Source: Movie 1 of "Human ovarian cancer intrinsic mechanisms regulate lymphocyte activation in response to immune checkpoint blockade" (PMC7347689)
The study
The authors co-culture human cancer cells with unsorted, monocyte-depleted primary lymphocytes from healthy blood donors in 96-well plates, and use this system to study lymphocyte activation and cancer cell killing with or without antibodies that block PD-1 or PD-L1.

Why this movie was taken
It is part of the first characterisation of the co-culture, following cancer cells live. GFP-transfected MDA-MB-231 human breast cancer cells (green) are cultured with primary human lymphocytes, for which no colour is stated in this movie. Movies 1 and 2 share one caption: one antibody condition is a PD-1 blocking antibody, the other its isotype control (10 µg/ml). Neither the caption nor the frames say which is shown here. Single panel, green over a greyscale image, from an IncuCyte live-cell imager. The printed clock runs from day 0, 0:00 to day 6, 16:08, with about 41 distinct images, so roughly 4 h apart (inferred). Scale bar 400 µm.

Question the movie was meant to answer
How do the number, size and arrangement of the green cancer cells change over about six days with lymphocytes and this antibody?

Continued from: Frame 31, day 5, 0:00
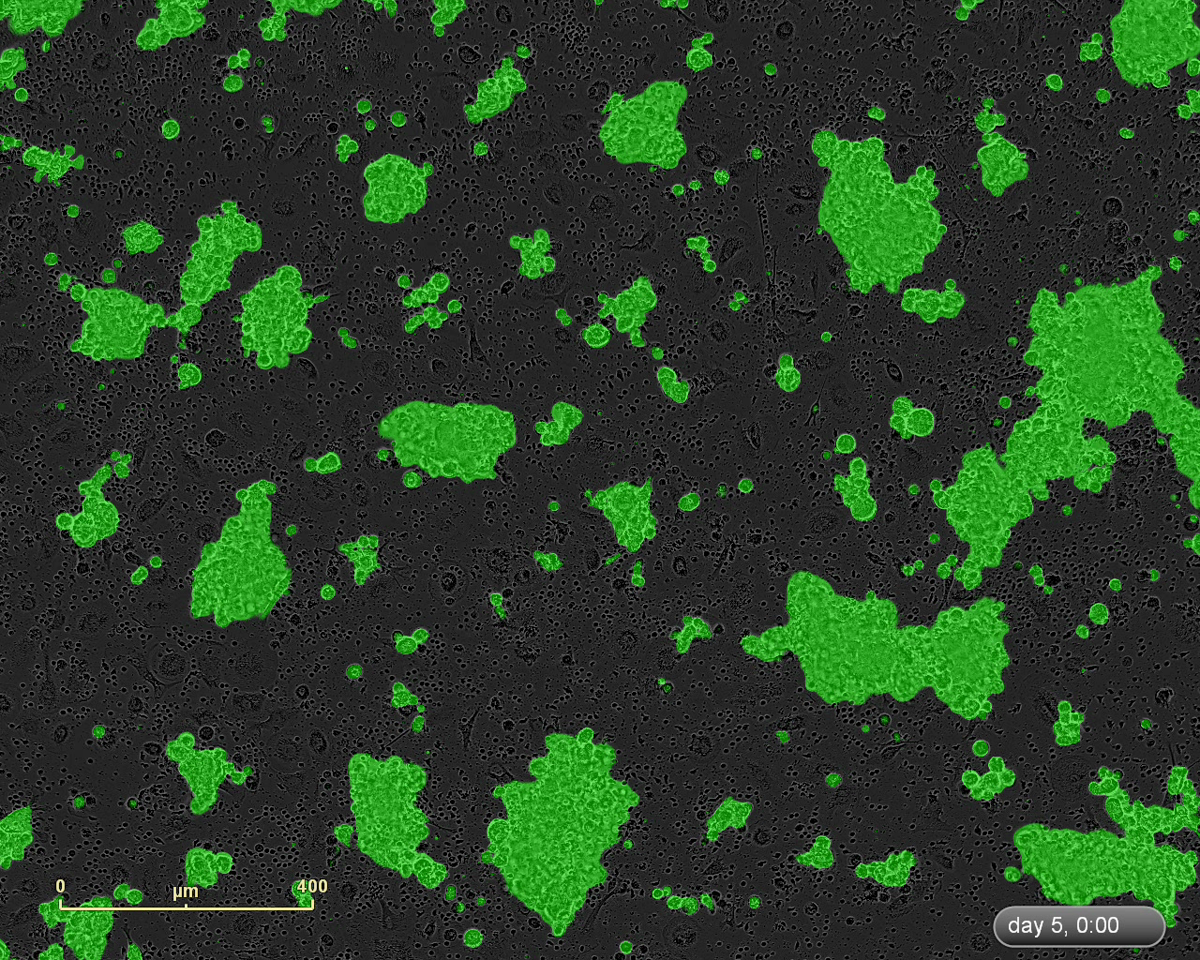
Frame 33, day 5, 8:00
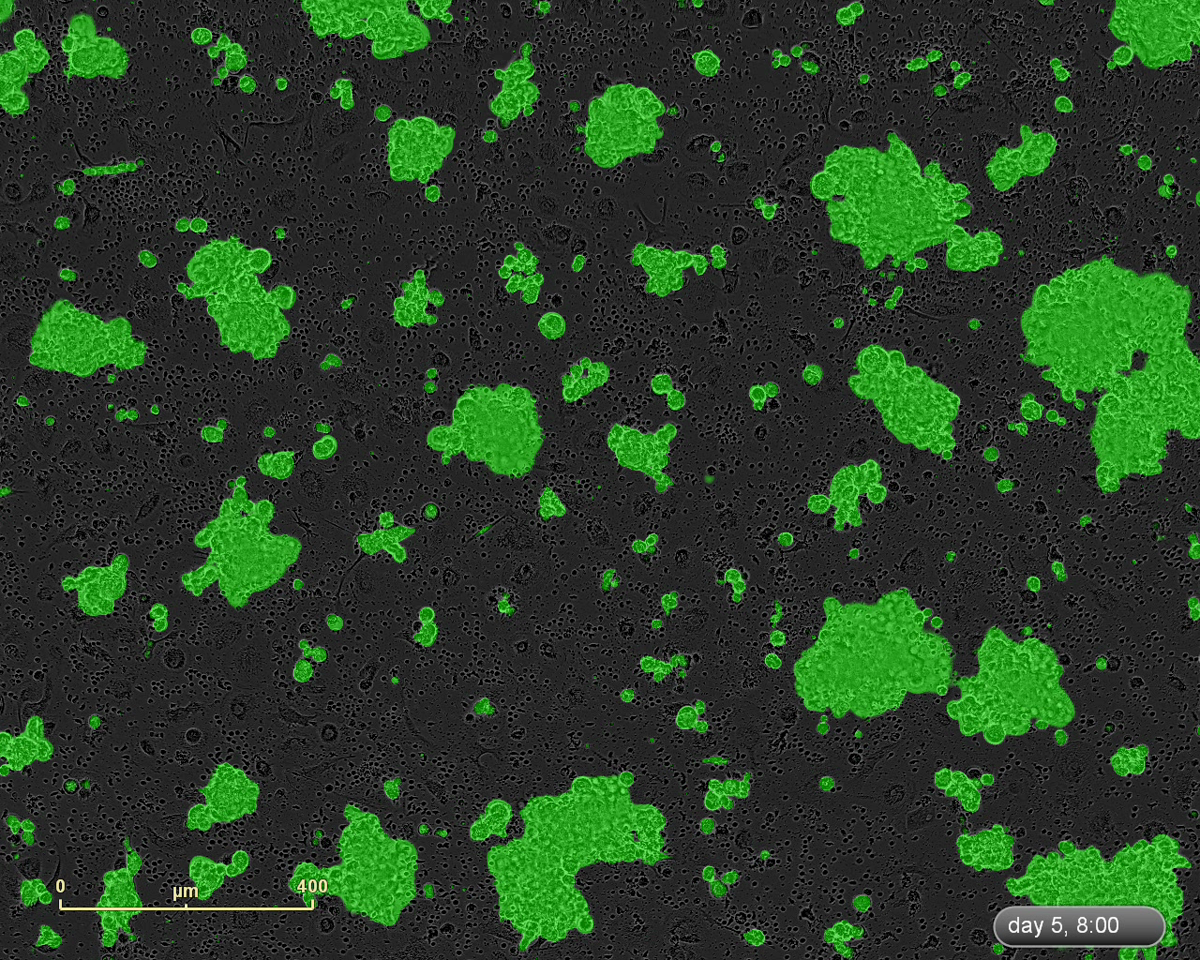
The tumour aggregates undo the two largest joins I described at day 5, 0:00, so contact that looks broad can still fail. Within 4 h the body formed by docking onto the bar splits into two compact masses, which stay separate, almost touching, at 8:00. The long right-hand chain loses its lowest lobe in the same 4 h. Calling these assemblies continuous was premature: the cells had probably not yet built strong adhesions across the boundary, and drift or fluid movement could pull them apart. The chain's remaining lobe holds, leaving a small gap where it meets the parent mass.

Left of centre, two neighbouring masses join, then shorten from about 290 to 240 µm, consistent with cohesion and cortical tension. The lower-central body instead elongates and becomes bent around a deep notch, by opening out or by gaining and losing pieces.

GFP-positive area is roughly similar and lymphocytes remain mostly dispersed. The splits leave large intact masses, which points to mechanical separation rather than killing.

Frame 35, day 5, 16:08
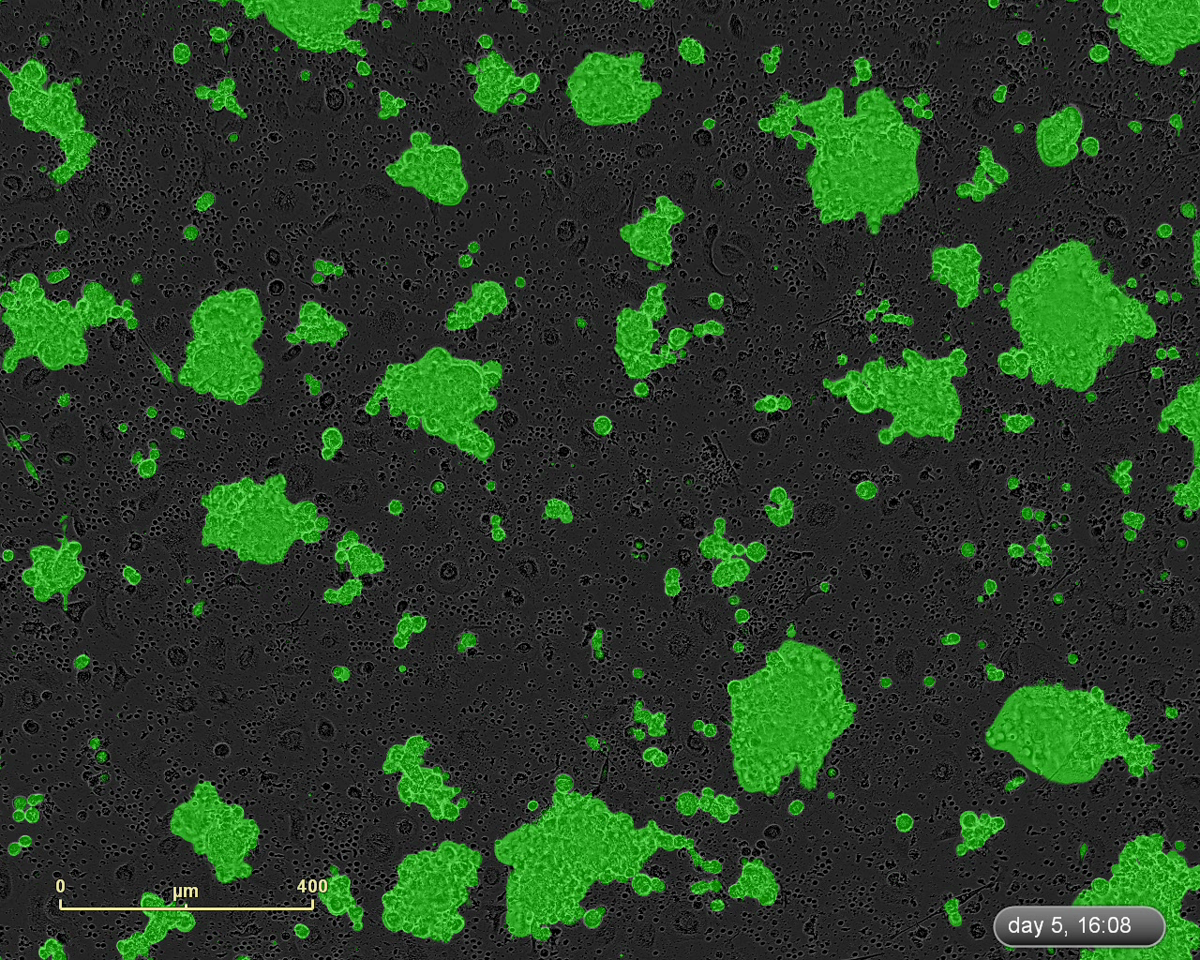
The tumour aggregates keep pulling apart at narrow joins while closing up internally, so cohesion within a mass again outlasts contact between masses. The lower-right pair rejoins through a thin neck within 4 h, but by 16:08 two large masses there lie about 200 µm apart, too far for slow crawling, so drift or flow probably broke a weak join. The right-hand assembly's lower lobe, which I said was holding, separates in the first 4 h, leaving a compact parent about 240 µm across; the gap between them was probably an opening seam.

Meanwhile the lower-central body fills its deep notch, mostly by 12:01, and the two-lobed mass at left loses most of its waist in the last 4 h, both consistent with adhesion and cortical tension.

GFP-positive area is similar or slightly lower, but the detached lobe now lies at the field edge. Lymphocytes remain mostly dispersed, without evident clearance.

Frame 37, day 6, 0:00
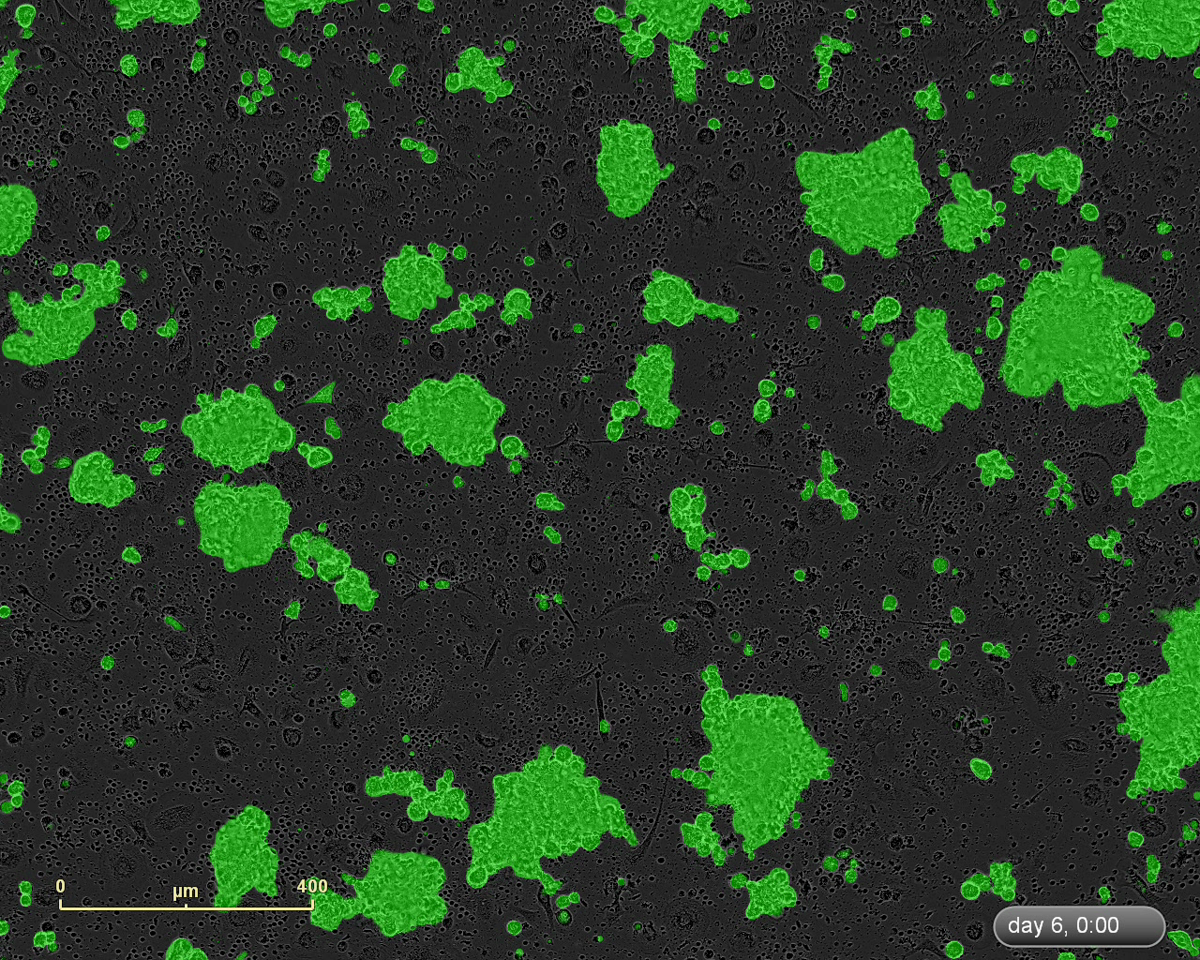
The tumour aggregates are mostly tightening inside their own boundaries, with only small joins made. The two-lobed mass at left loses the rest of its waist, from a bar about 195 µm long at 20:09 to a broad oval near 175 by 140 µm by 0:00, while the mass beneath it draws in or sheds its side arm. Both fit adhesion and cortical tension, though rotation may add to the shape change.

The lower-right pair keeps separating, its gap growing from about 220 to 460 µm, which supports drift or flow having parted them. The large mass near the right edge gains an upper lobe and a basal notch, so compaction reverses there, and it now touches an edge neighbour through a thin contact that may not last.

A flattened, triangular GFP-positive cell beside the left masses suggests that some tumour cells can still spread.

A mass leaving the lower-right corner limits GFP-area comparison. Lymphocytes remain mostly dispersed, and large aggregates persist without evident clearance.

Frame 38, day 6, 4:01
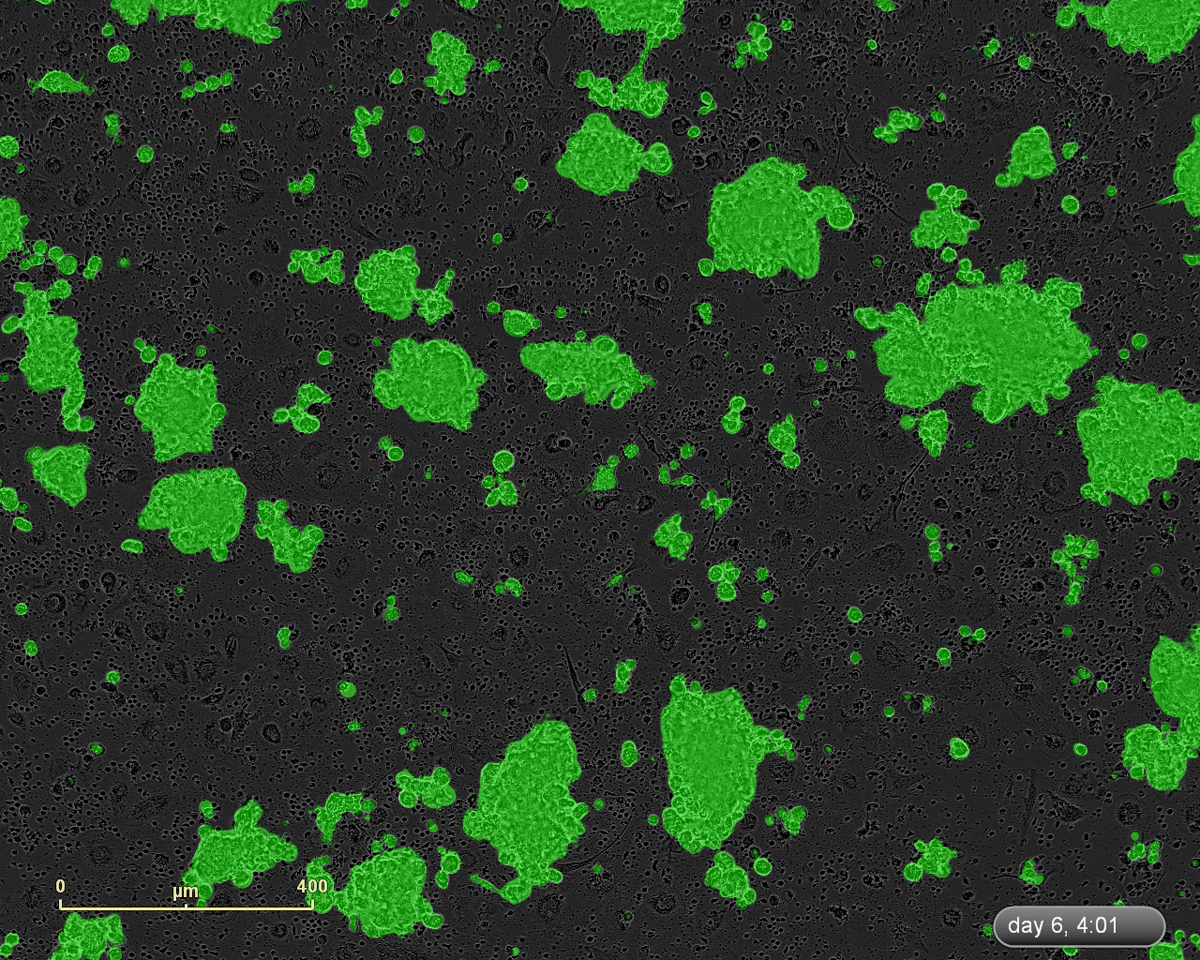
The tumour cells make a new broad join while losing a thin one. The large mass near the right edge and the smaller one to its left now form a continuous body about 375 by 250 µm, its outline still notched where they probably met. The thin contact with the edge neighbour is gone, as I suspected it might be. The broader join may give cells more boundary on which to build adhesions, but earlier splits show that even this may not hold.

Near the centre, two small elongated groups disappear as separate bodies and a bar about 210 µm long lies nearby, probably their merger. The large mass above rounds up, retaining or gaining a side arm. It appears to move left by about 140 µm, but the flat cells on the plastic shift left by about 40 µm too, so the mass itself moves roughly 110 µm. Other masses also move by unequal amounts, so drift or flow probably adds to the field shift.

The GFP-positive area is roughly similar and lymphocytes remain mostly dispersed, so net clearance is still not evident.

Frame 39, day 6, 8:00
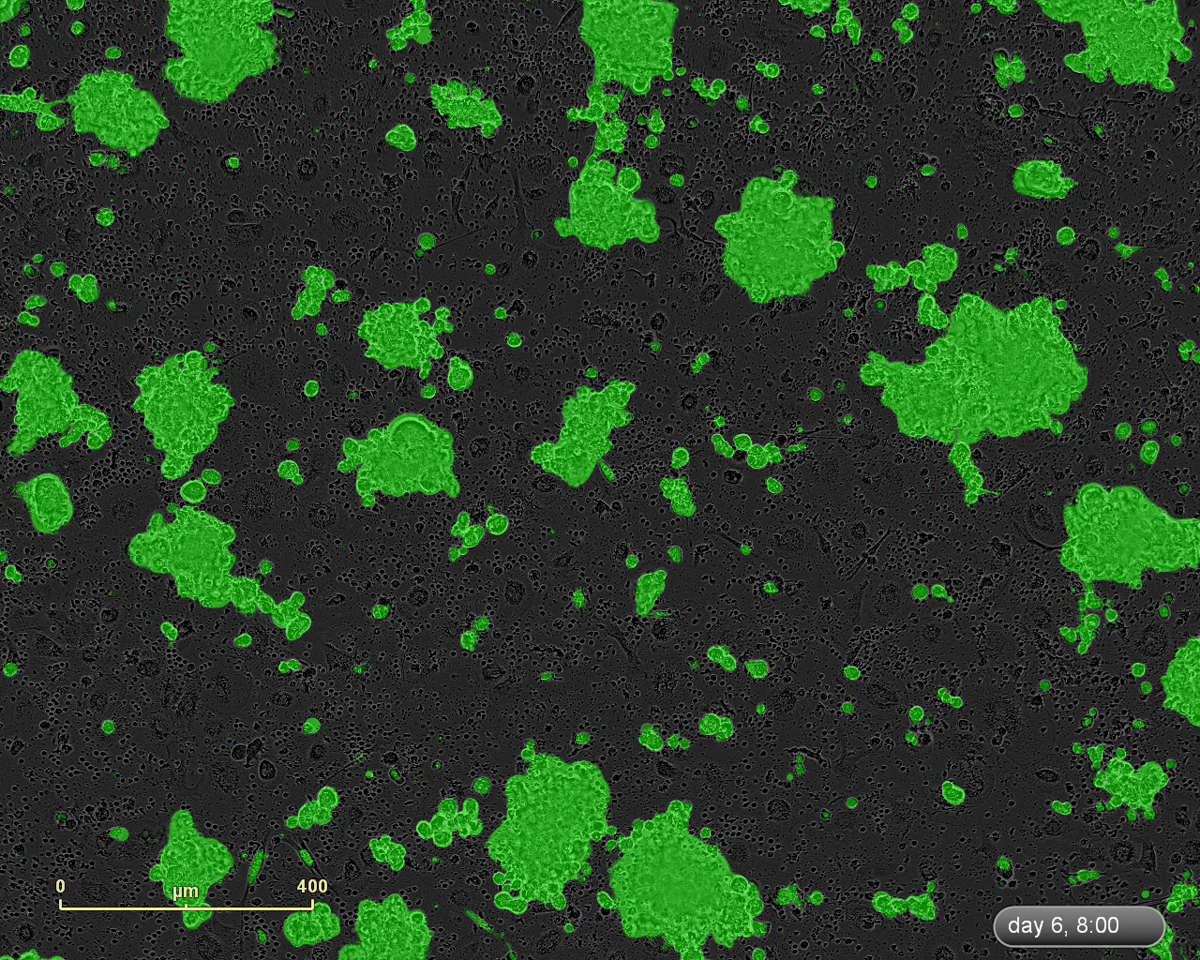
The tumour cells are consolidating the new broad join while small clumps attach and detach around the larger masses. The body near the right edge stays whole, its lower-left outline fills in, and its core is now about 355 by 235 µm, with a thin string of cells hanging below. The mass above it appears to absorb its side arm and becomes nearly round, about 200 µm across, probably through cohesion and cortical tension.

The two large lower masses close a gap of about 115 µm until they almost touch. The whole field shifts down by about 60 µm; measured against the flat cells on the plastic, the right mass moves roughly 120 µm and the left about 50 µm towards it, so both approach. The central bar turns obliquely, and the oval mass to its left appears to rotate with its smooth arched margin, as expected of weakly anchored bodies. At left, a mass gains a neighbouring group as a tail; at the right edge, two touching masses separate.

Some GFP-positive cells remain spindle-shaped on the plastic, while many unlabelled spread cells are broad and flat with a granular centre. GFP-positive area is roughly similar and lymphocytes remain mostly dispersed, so net clearance is still not evident.

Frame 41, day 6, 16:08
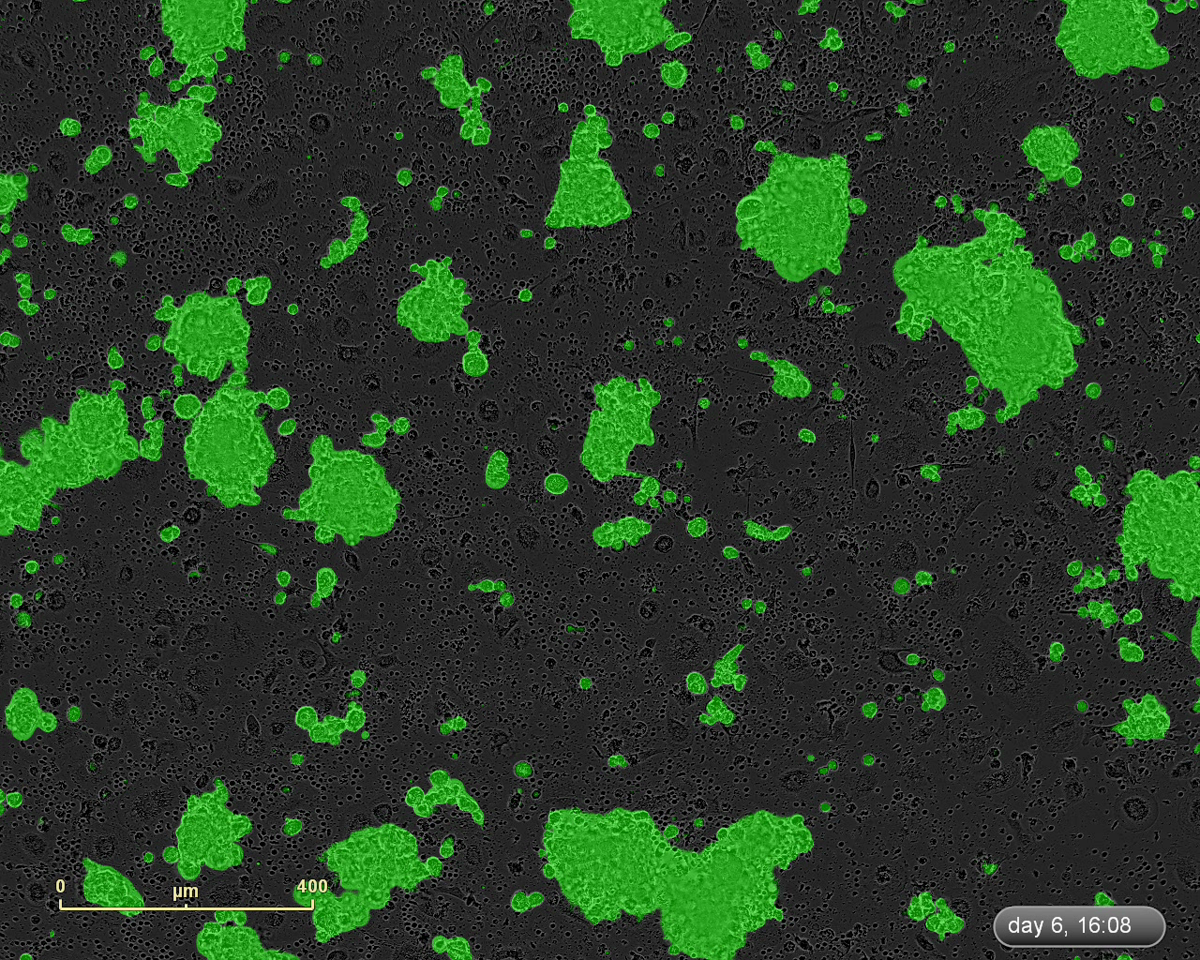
The tumour cells turn the near-contact between the two large lower masses into a broad join within 4 h, and by 16:08 it spans about 430 µm with a deep notch still marking the boundary. The large right-hand body instead regains a waist by 12:01, then turns obliquely with a ragged, gapped upper arm, so my claim that its join was consolidating was premature. The left mass's tail is drawn in or shed, leaving a compact oval, while a thin string between two neighbours forms and is lost, so broad contacts still seem to outlast thin ones.

Over six days, scattered GFP-positive cells have become multicellular masses hundreds of micrometres across, and their projected area has tripled. Proliferation probably supplies much of that gain, while adhesion, cortical tension and drift arrange it. Area falls by about 7% in these last 8 h, but a 70 µm field shift moves masses across the edges. Lymphocytes stay dispersed and remain about 15-25% sparser between the masses than at the start, so no net expansion is visible. Net clearance is never evident, though killing offset by division remains possible. Without the paired condition or a lymphocyte-free control, this movie alone cannot show whether PD-1 was blocked or mattered.

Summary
MDA-MB-231 cells begin as scattered GFP-positive singles and small groups among far more numerous donor lymphocytes. Within 4-8 h they form small aggregates, probably by crawling, colliding and sticking, with drift of weakly attached clumps; many groups contain ten or more cells by 20 h. By day 2, 12:01, the largest masses are about 220-260 µm long. From day 2, 20:09, compaction accompanies merging, probably through adhesion and cortical actomyosin tension. The largest assembly is a chain nearly 600 µm long at day 5, 0:00.

Joining is reversible: the largest joins at day 5, 0:00 have failed by 4:01, while other masses close notches and waists. At day 6, 16:08, multicellular masses remain, including a joined body about 430 µm wide. GFP-positive area rises from 6% of the field to 17% at day 3, 4:01 and peaks at 21% at day 5, 4:01, ending at 19%. It first doubles in roughly two days, so proliferation probably contributes. Lymphocytes stay dispersed and thin by about a quarter by day 3, with little recovery. Net tumour clearance is never evident.

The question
The movie answers this mostly. Arrangement and size are clear: about 330 separate GFP-positive bodies at day 0, 0:00 become about 150 by day 4, 0:00, when roughly three quarters of the GFP-positive area lies in masses the size of a 100 µm disc or larger. Such masses persist to day 6, 16:08. These are sizes of aggregates, not of individual cells.

Cell number is not resolved. GFP-positive area triples, but projected area misses thickness, masses cross the field edges, and unlabelled tumour cells may be missed. The late plateau could reflect compaction, slower growth, or division balanced by killing.

The companion movie under the other antibody helps. It starts with the same GFP-positive area, but peaks near 14% of the field and ends at 11%. Its lymphocytes do not thin over six days, late cells gather in dense patches, and small GFP-positive fragments more than double. Its tumour cells also clump, so aggregation does not depend on the antibody. If the inhibition by PD-1 blockade named in the caption is what this pair shows, the present well is probably the isotype control. That is an inference from one well each, without labels or a lymphocyte-free control.

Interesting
1. Narrow joins often fail, and some broad ones do too, while masses stay cohesive internally. In other work, MDA-MB-231 and related lines cluster without adherens junctions through hyaluronan and CD44, with contacts later stabilised by desmosomes (PMC12881594). Adhesion may therefore need time to mature across a boundary, with drift or flow testing it first. I am confident that joins reverse, but unsure of the cause. Faster imaging, hyaluronidase or CD44 blockade, and myosin inhibition would test it.

2. Unlabelled cells stay spread on the plastic, mostly as spindles early and more often broad, flat and granular from about day 3, while most labelled cells aggregate. At day 3, 12:01 and 16:08, faint GFP within dark granular material beside one mass could be a phagocyte with tumour debris. They could be residual monocyte-derived cells, GFP-low tumour cells, or both. In the companion movie few are evident late on. Staining for CD45, CD14 and a tumour marker, plus separate cultures, would resolve their identity.

3. GFP-positive area plateaus late without lymphocyte expansion here, whereas it plateaus earlier and lower in the companion well, where lymphocytes do not thin. Immune pressure could explain the difference between wells, while crowding and compaction could explain the plateau here; both remain speculative. Confocal imaging of labelled lymphocytes with caspase-3/7 and proliferation reporters, with and without lymphocytes, would separate them.

